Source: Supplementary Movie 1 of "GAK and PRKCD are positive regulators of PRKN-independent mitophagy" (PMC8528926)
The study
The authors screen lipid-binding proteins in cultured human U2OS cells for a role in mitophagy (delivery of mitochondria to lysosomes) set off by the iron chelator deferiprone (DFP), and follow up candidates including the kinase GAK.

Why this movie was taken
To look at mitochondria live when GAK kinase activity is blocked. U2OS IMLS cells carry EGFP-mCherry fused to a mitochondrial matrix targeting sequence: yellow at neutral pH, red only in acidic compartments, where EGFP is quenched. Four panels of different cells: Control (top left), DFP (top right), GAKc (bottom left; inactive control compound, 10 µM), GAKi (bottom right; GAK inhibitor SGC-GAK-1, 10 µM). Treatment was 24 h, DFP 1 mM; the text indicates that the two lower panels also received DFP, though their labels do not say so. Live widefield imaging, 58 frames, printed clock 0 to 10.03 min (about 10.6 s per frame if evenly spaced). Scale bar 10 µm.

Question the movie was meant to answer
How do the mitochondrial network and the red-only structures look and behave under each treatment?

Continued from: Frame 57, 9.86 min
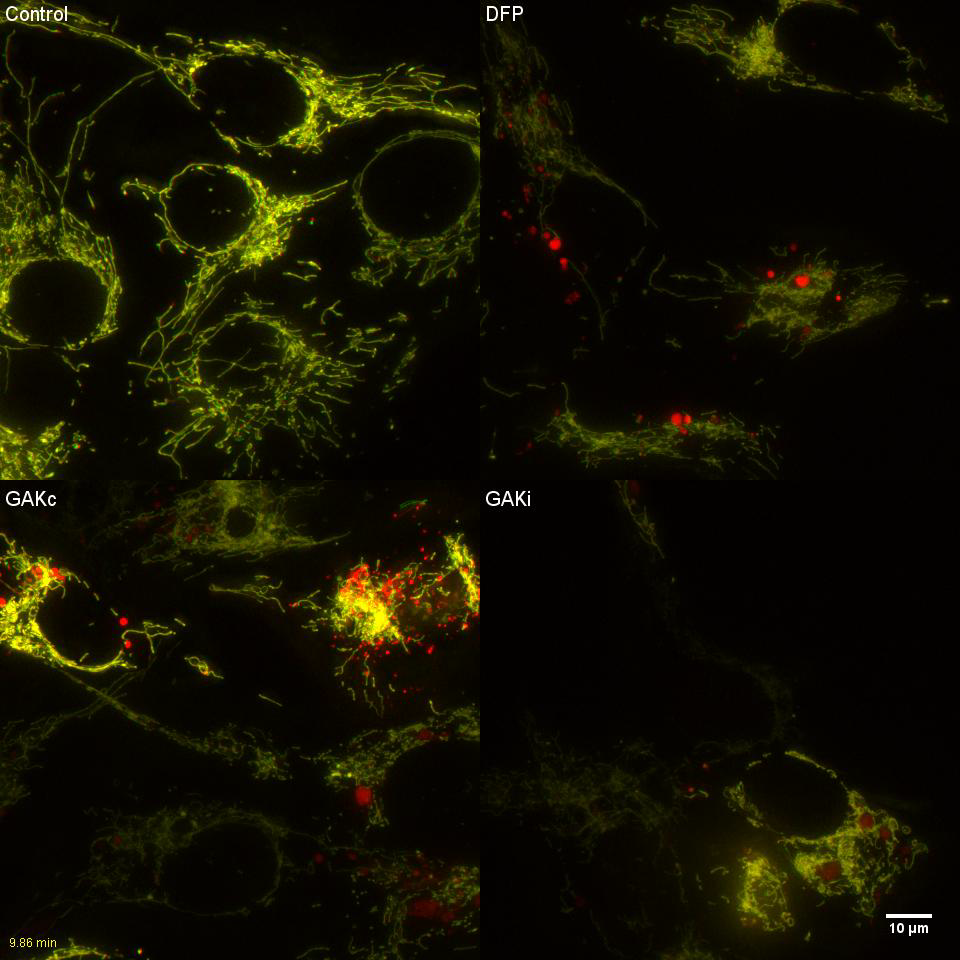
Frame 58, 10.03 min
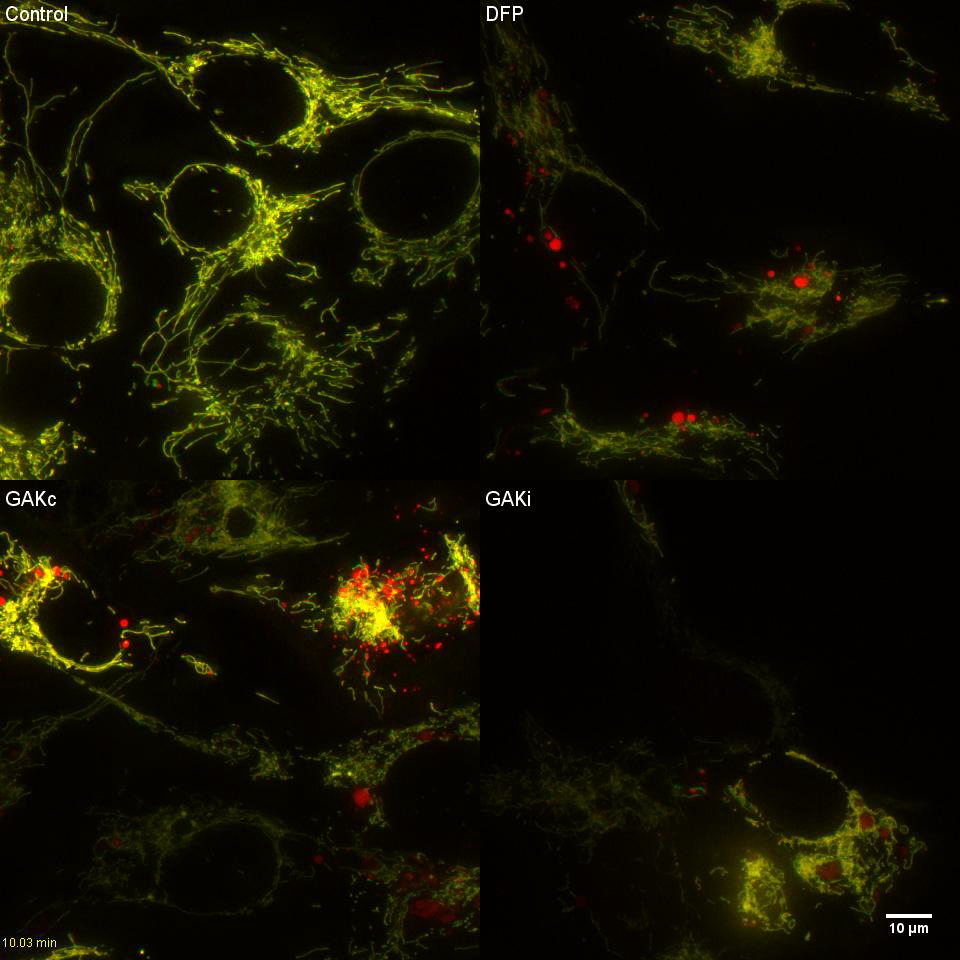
Over this last 10 seconds or so, fast motor-driven movement affects mainly loose mitochondria and small acidic bodies, while the overall layout of each cell holds. In DFP, the lower cell's two large acidic bodies part by about half a micrometre, one more contact ending without fusion. In GAKc, the folded coil and the short straight piece stay put, so the collapsed mitochondrion does not spring back. A neutral-pH tubule beside the strongly labelled right-hand cell folds into a hook.

In Control, peripheral tubules bend, and the retracted branch stays folded on its own bundle, leaving the gap to the left-hand cell open.

In GAKi, the small mitochondrion near the acidic bodies shows offset EGFP and mCherry edges, probably because it moved between channel exposures. The clumps and large bodies stay still. Ten minutes therefore show persistent acidic compartments, but no traceable new delivery or measurable mitophagy rate.

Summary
Mitochondria in U2OS cells form flexible tubules that are carried, bent, joined and divided. In mitophagy, pieces reach lysosomes, where acid quenches EGFP while mCherry persists. After 24 h of treatment, the movie samples an established state. At 0.00 min, Control cells have extended networks and almost no mCherry-only bodies. DFP and GAKc cells have tubules plus many such bodies. Strongly labelled GAKi mitochondria form two dense, looped clumps containing large, dim mCherry-rich bodies.

These layouts persist to 10.03 min while the parts move, probably along microtubules. A Control branch extends to touch a neighbouring cell's network at 5.3 min, loses contact by 8.45 min and then retracts. In DFP, an open mitochondrial loop closes into an EGFP-positive ring at 1.8 min and opens at 4.9 min, while acidic bodies meet and part. In GAKc, a mitochondrion unfolds, lengthens from about 18 to 27 µm, loses its rear piece at about 9 min and coils. In GAKi, a mitochondrion and two small acidic bodies shuttle to and from the perinuclear strands while large bodies barely move. No neutral-pH mitochondrion could be followed into an mCherry-only state.

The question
The movie answers partly. Every frame, from 0.00 to 10.03 min, shows the layout differences: extended networks with few acidic bodies in Control; filaments with bright acidic bodies in DFP and GAKc; and clumped but still flexible mitochondria around dim bodies, the largest about 4 µm across, in GAKi. Mobility does not separate the conditions: the largest bodies in two DFP cells move as little as those in GAKi, and small GAKi bodies still run up to about 9 µm in 10 s. GAK inhibition therefore appears to alter network organisation without abolishing acidic mitochondrial compartments or their transport.

The evidence is limited to a few cells per condition. The dim GAKi neighbour is less clumped, and one GAKc cell also has a dense perinuclear mass. Expression varies, the lower panels' DFP treatment comes from the text, and onset was not filmed. Neither mitophagy rate nor GAK specificity can be judged.

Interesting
1. Large acidic bodies in the lower DFP cell repeatedly touch, roll around each other and part, by up to 7–8 µm at 3.3 and 9.0 min, before meeting again. Full fusion may be restrained, although brief content exchange is possible, as in kiss-and-run between late endosomes and lysosomes [PMC8186482]. The contacts are clear, the bodies' identities between frames less so. Faster confocal imaging with LAMP1 and two-dextran content mixing would test this.

2. The long GAKc mitochondrion lengthens in two steps as short pieces join its end (about 4.9 and 6.2 min), then separates near its rear at about 9 min while the rest coils. This suggests fusion followed by fission under tension. A small body travelling with it keeps EGFP, so it may be a fragment or an unacidified vesicle. The joining and separation are clear; membrane fusion, fission and attachment are guesses. Fast volumetric imaging with labelled DRP1, microtubules and LAMP1, plus acute nocodazole, would help.

3. The GAKi bodies are dim, and the largest exceed those measured in DFP. Incomplete degradation could enlarge them: in GAK-deficient podocytes, autolysosomes accumulate because lysosomal enzymes are missorted although acidification persists, but a fragment lacking the kinase domain rescues this [PMC13742993], so a kinase inhibitor need not act the same way. Size and dimness are clear in these few cells; a GAK effect is uncertain. Size-matched measurements, lysosomal pH and protease assays, and rescue with inhibitor-resistant GAK would test it.

